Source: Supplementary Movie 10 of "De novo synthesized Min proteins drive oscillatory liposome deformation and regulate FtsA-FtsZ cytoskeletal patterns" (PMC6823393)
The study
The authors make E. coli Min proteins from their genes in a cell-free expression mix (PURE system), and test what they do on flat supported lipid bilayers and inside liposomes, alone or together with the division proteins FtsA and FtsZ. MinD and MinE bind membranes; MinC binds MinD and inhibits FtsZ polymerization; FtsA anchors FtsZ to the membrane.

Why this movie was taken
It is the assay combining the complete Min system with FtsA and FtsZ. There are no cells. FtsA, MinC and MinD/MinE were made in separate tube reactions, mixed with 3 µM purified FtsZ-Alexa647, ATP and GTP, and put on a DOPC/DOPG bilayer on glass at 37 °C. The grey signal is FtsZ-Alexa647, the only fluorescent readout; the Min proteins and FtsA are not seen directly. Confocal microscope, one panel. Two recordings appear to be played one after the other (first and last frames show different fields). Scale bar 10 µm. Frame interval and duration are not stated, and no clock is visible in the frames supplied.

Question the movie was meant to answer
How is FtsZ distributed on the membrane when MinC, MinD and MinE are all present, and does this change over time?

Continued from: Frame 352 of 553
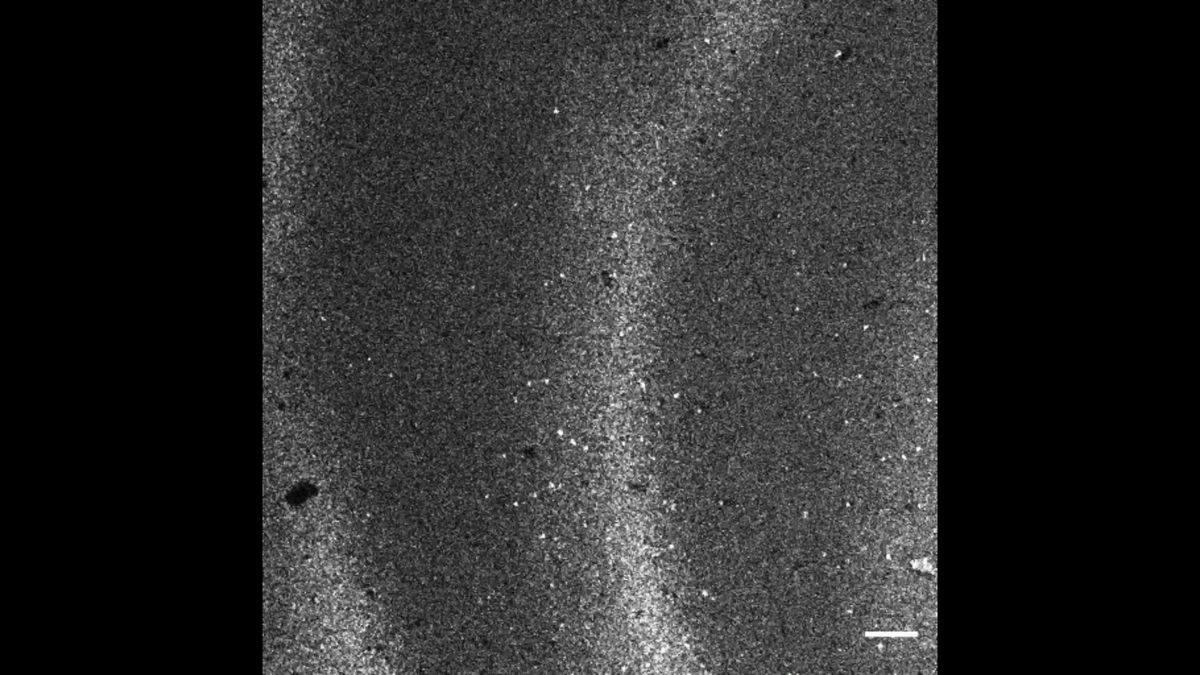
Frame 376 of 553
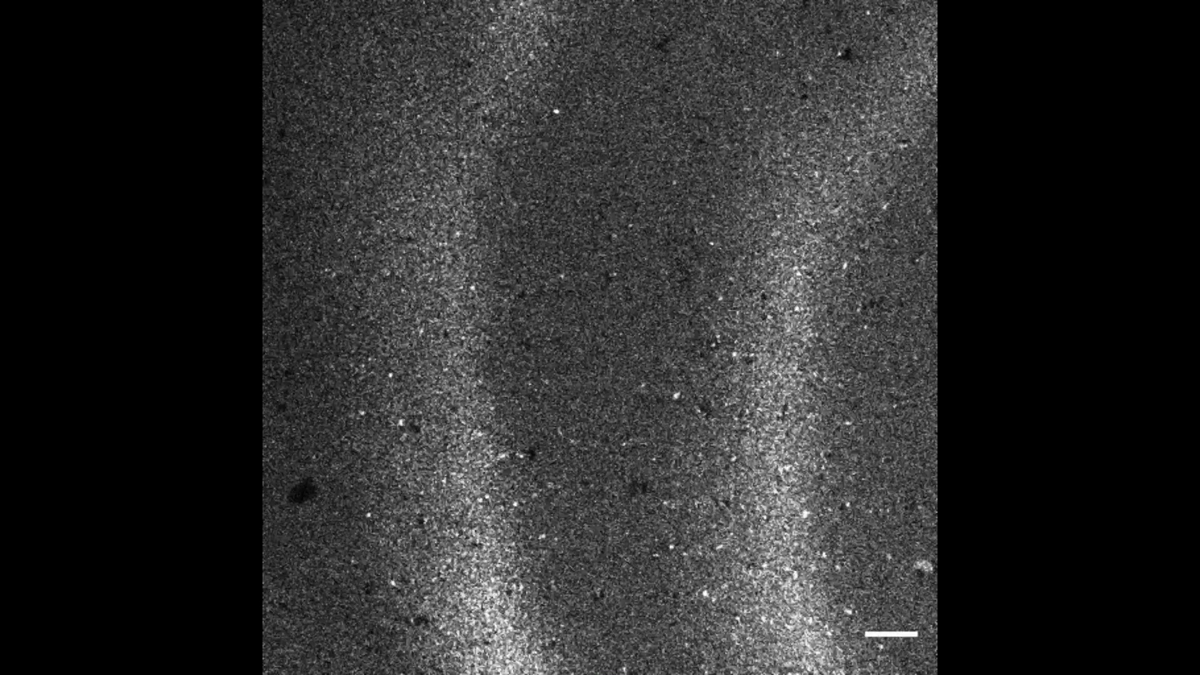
FtsZ completes another cycle of binding and release, as expected if successive MinCD waves follow one another across the bilayer. The third zone, earlier just filling at the right margin, is now a full band: FtsZ starts to clear behind it by about frame 361. It trails the older band by about 60 µm in the lower half, and both advance left by roughly 25–30 µm there. The oldest zone leaves the field.

FtsZ again returns gradually. Ahead of the older band, a faint shoulder keeps spreading throughout, a little more slowly around frames 364–373 and faster afterward, while release from the rear stays even. The leading flank is about 10 µm wide and the rear about 5–6 µm, so at any point FtsZ recovers more slowly than it is cleared. That fits MinE-driven MinD release followed by slower FtsZ reassembly on FtsA.

The lagging upper part of this band moves about 40 µm and largely catches up, so the band straightens; neighbouring membrane regions are probably coupled by Min exchange and diffusion. Some clusters stay bright after the band passes, so part of the FtsZ resists clearing.

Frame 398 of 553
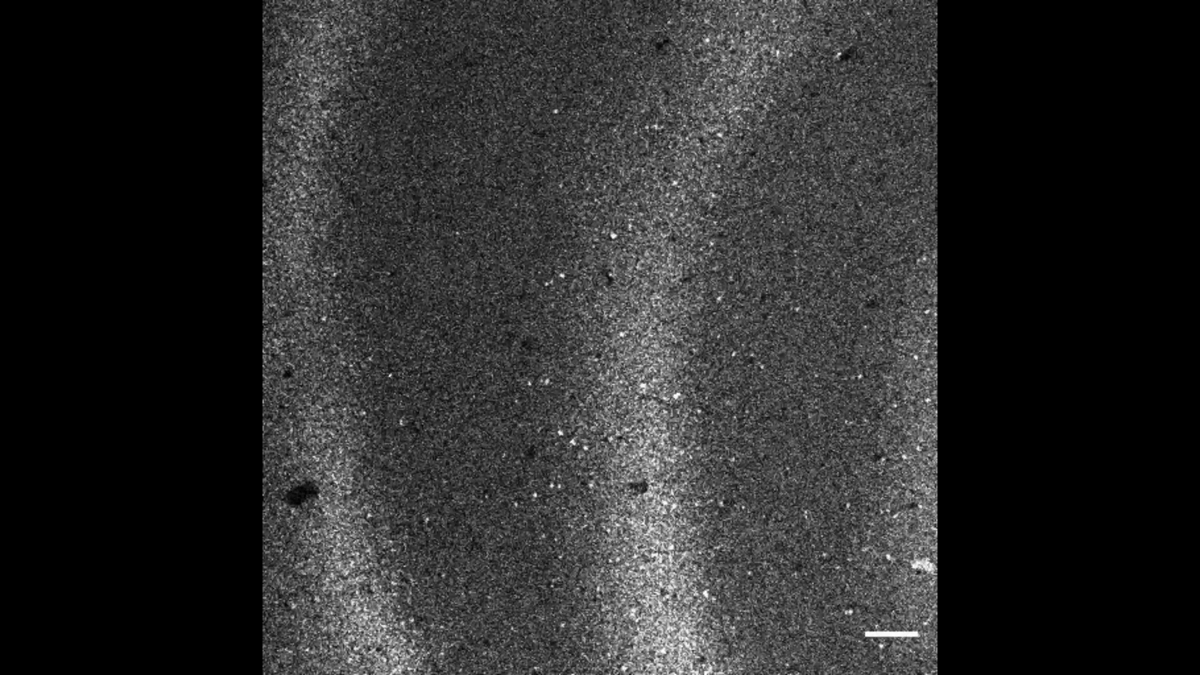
FtsZ begins a further round of binding while the established wave continues: a fourth zone brightens along the lower right margin by about frames 391–394, on membrane cleared earlier. It forms nearly 60 µm behind the full band, so the spacing holds, and it appears about 48 frames after the third. The following bands also bind FtsZ about as strongly, which means ATP and GTP are not yet limiting.

FtsZ recovery this time shows no marked pause. In the central band's lower half the leading edge advances about 9 µm between frames 391 and 398 or so, close to the distance cleared at the rear, and the band keeps a width of about 18–20 µm. Attachment ahead and release behind are therefore nearly balanced, so the slowing seen earlier is not a fixed feature of every stretch of the cycle.

Small clusters brighten some 5–12 µm ahead of this edge, supporting early FtsZ reassembly there. The lagging upper part again moves farther than the lower part, consistent with coupling between neighbouring regions.

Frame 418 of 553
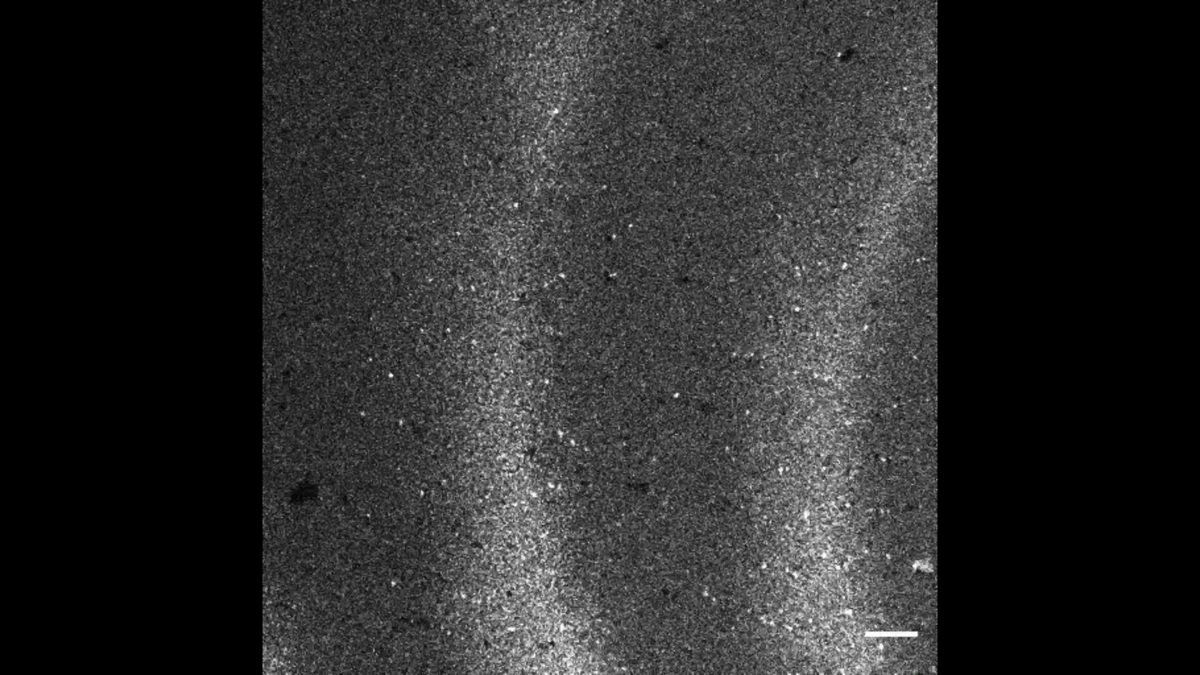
FtsZ completes another round of binding and release. The fourth zone, just filling at the right margin at frame 398, is now a full band, with FtsZ clearing behind it from about frame 409. It trails the older band by about 60 µm, and the previous band reached this stage some 48 frames earlier, so the Min cycle probably keeps a steady period.

Recovery still precedes the crest: the older band keeps a faint leading shoulder that FtsZ fills steadily while release from the rear continues. Several small clusters ahead of this band stay in place as the crest passes and are still bright at its rear, so they are fixed sites where FtsZ leaves later than on the membrane around them.

The upper part again moves about 40 µm against 26 µm below. Because the oldest band's upper part had already moved ahead of its lower part, coupling alone does not explain this; a curved front or locally faster Min wave fits better.

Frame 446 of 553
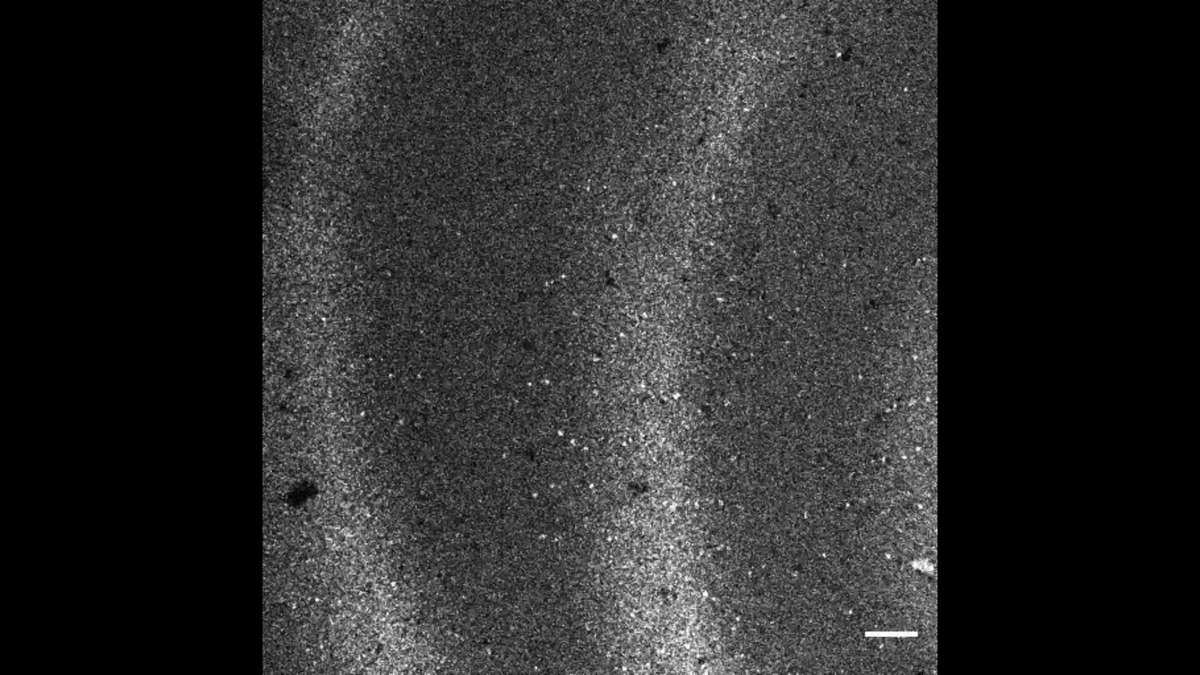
FtsZ starts a fifth round of binding at the right margin by about frames 439–442, some 48 frames after the fourth zone appeared there, much as the fourth followed the third. The MinCD wave train therefore probably keeps its period. The two established bands stay about 60 µm apart in their lower half and advance left by a little over 30 µm there, against about 40 µm above.

Recovery and clearing again stay close to balance. The right-hand band is narrowest, about 15–16 µm, around frames 424–433, widens slightly by frame 436 and narrows again, while its leading edge keeps advancing throughout. The left band also widens until about frame 436 and then narrows toward the field's edge. These small width changes do not show whether their cause is local or common to the field.

A pair of small clusters dims after the earlier band passes, then brightens at the same sites by about frame 437, before the next crest. These are probably fixed sites where FtsZ reassembles on FtsA early as MinC leaves, while a neighbouring cluster stays bright throughout.

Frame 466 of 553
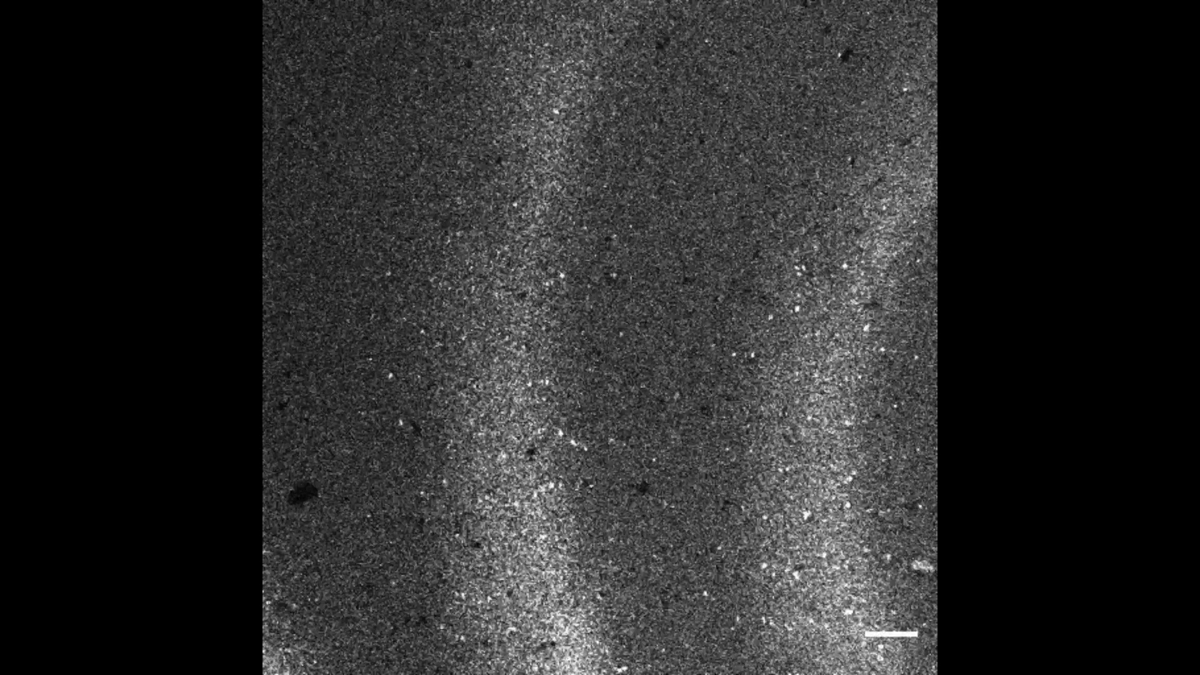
FtsZ completes a fifth round of binding and release, so the membrane still supports regular cycling. The zone just filling at the right margin at frame 446 is now a full band, and FtsZ is clearing behind it from about frames 457–460, some 48 frames after the fourth band reached that stage. It trails the older band by about 60 µm. That band advances left by about 27 µm below and 36 µm above.

The oldest band ends differently in its upper part. FtsZ fades from the field's left margin first, and the last of the band disappears by about frame 457 roughly 10 µm short of that margin, so it has been cleared from both sides. Probably a Min wave from beyond the field meets the one that follows this band.

The new band's upper part lags and the older band straightens as it travels, as its predecessors did. This probably reflects a recurring MinCD front shape, not a one-off disturbance.

A cluster group ahead of the central band stays bright and is now at its rear, while a pair of faint sites brightens just ahead of the new band, supporting early FtsZ reassembly there. The apparent tearing in frames 451–456 is video corruption, not bilayer rupture.

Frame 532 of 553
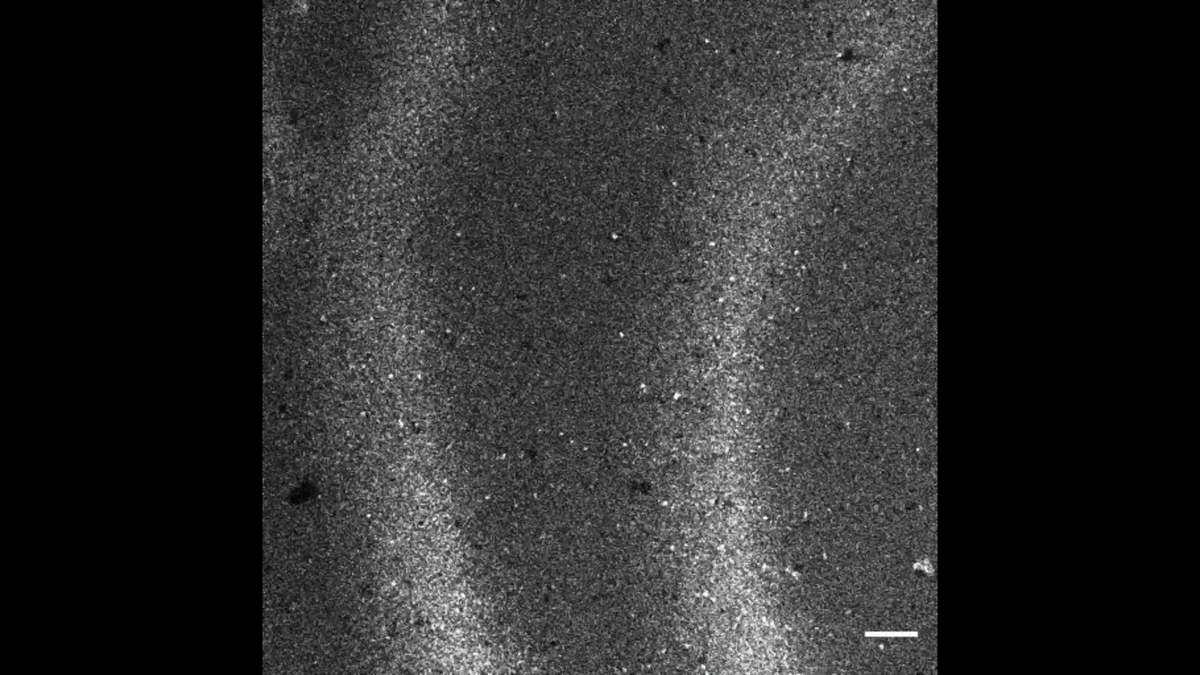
FtsZ completes a sixth round of binding and release: a new zone fills along the right margin by about frames 493–499 and has cleared behind itself by frame 521, roughly 48 frames behind its predecessor. It trails the older band by about 60 µm, so the probable MinCD wave train keeps its period and spacing with no sign of ATP or GTP exhaustion. The older band travels about 80 µm left below and about 105 µm above, straightening like the bands before it, while the new one repeats their lagging upper part.

At the upper left, a second FtsZ front now travels the opposite way. From about frame 478 FtsZ attaches at the left margin and spreads inward, closing an FtsZ-poor gap until it meets the arriving band some 12 µm inside; the merged zone is gone by about frame 505. A stronger front enters there again from about frame 520 and is approaching the next band by frame 532. Two Min wave systems probably collide here, with FtsZ briefly filling the shrinking gap before both sides clear.

A cluster group at the older band's rear dims by frame 477, rebrightens at the same sites ahead of the next crest by frame 499, and fades again by frame 532. I called such sites partly resistant to MinC, but these only release FtsZ late, probably because clustered polymer disassembles more slowly. A neighbouring cluster, bright by frame 477, does survive the clearing, so resistance varies between sites.

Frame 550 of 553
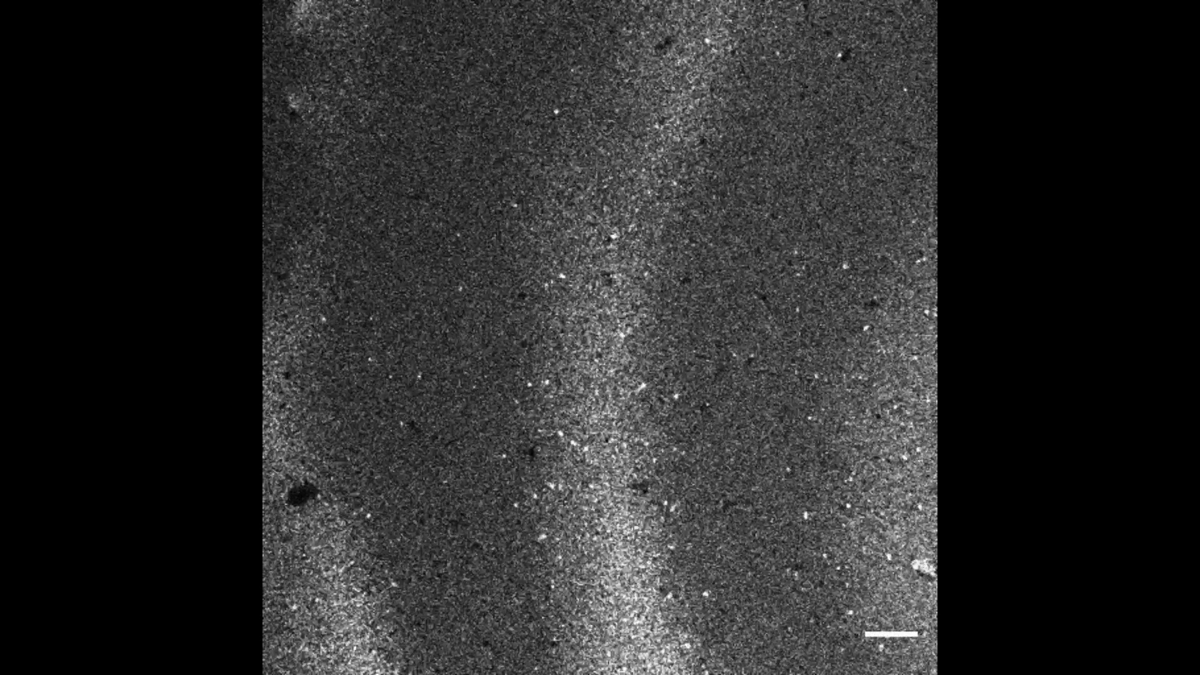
FtsZ begins a seventh round of binding: the right margin starts to fill by about frames 544–547, nearly 60 µm behind the central band, so cycling is still regular as the movie ends, with ATP and GTP apparently not limiting. The central band advances left by about 20–25 µm below and 35–40 µm at its top, straightening as before. In its lower half FtsZ keeps attaching ahead at about the pace it is released behind, and the band stays some 18–20 µm wide.

At upper left, FtsZ closes on an FtsZ-poor pocket from both sides. The front that entered from the left margin keeps moving inward, and the oldest band comes the other way, thinning as its rear clears; they meet some 12 µm inside the margin by about frames 544–547. The merged zone is already fading by frame 550, first at the margin. Probably the pocket is a Min zone that shrinks as MinE releases MinD, while new Min waves clear FtsZ behind both fronts. This recalls the first recording, where FtsZ closed in on cleared zones and then let go, and shows the wave train is not uniform everywhere.

A row of clusters ahead of the central band brightens by frame 541, then is overtaken, again supporting early local FtsZ reassembly.

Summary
FtsA anchors FtsZ to the bilayer, where it polymerizes with GTP. MinD recruits MinC, which disrupts the polymers. MinE releases MinD, probably letting FtsZ return. Membrane-bound FtsZ reports the permissive zones; Min itself is unseen.

In the first recording (to frame 274), FtsZ repeatedly filled and left patches, arcs and discs, out of step between regions. One patch merged by frames 115–126 and cleared by about 154, and a ring (frame 236) filled by 249 and was almost gone by 268. The layout came back to resemble its starting form after roughly 200 frames.

In the second (by frame 308 to the end), FtsZ formed broad bands about 60 µm apart that travelled left at a steady 1.2–1.3 µm per frame in the lower two-thirds. It attached along a broad leading flank and detached along a steeper rear, as expected if successive Min waves clear it. New bands followed every 48–49 frames or so, and a seventh round began at frames 544–547, with no sign that ATP or GTP was limiting. At upper left a second FtsZ front came the opposite way and merged with the arriving band (around frames 496 and 547). Fixed defects rule out drift. Each image is held for three frames, and real time and speed are unknown.

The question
With all the Min proteins present, FtsZ is confined to part of the membrane, and its distribution changes continually. It forms irregular patches and thin arcs in one field (frames 34–274) and regularly spaced travelling bands in the other (frames 308–550; compare 332, 418 and 550). Local filling and clearing alternate, so FtsZ is redistributed, not permanently lost.

The movie answers the distribution and its dynamics clearly, but the cause only partly, since Min is unlabelled. The same study's recording without MinC also shows travelling FtsZ waves, but as a faint modulation of a persistent FtsZ mesh, about a fifth of the contrast here or less. MinDE alone can therefore impose waves, and MinC most likely deepens the clearing; different fields and display settings limit that comparison. Other work agrees that MinDE without MinC can pattern FtsA-anchored FtsZ in antiphase (PMC9262947), and that MinDE waves redistribute unrelated membrane-bound proteins, including one carrying FtsA's membrane anchor (PMC6158289). The movie does not show why its two fields differ. Labelled MinD or MinC imaged with FtsZ would settle whether they alternate here.

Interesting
1. Thin FtsZ lines survive between cleared zones, then often thicken toward membrane cleared earlier (frames 142–170, 214–236). Fresh MinCD zones may stop at the MinE-rich rear of older ones, leaving MinCD-poor seams. The lines are certain, the mechanism a guess. Image labelled MinD and MinE with FtsZ, and vary MinE.

2. Opposed FtsZ fronts close on an FtsZ-poor gap at upper left, merge about 12 µm inside the field, and vanish (frames 478–505 and 520–550). The merging is clear; colliding Min waves are the likely cause. The same event may explain the filled discs of the first recording. Image a wider field with labelled MinD to find where the second wave starts.

3. Small clusters refill about 9 frames before the membrane around them and empty about 5 frames after it, mostly at the same sites round after round; about a quarter stay bright through the clearing. They may be nucleation sites or bundled FtsZ resisting MinC. Recurrence is fairly certain, composition unknown. Use FRAP, label FtsA, and test polymerization-defective FtsZ.

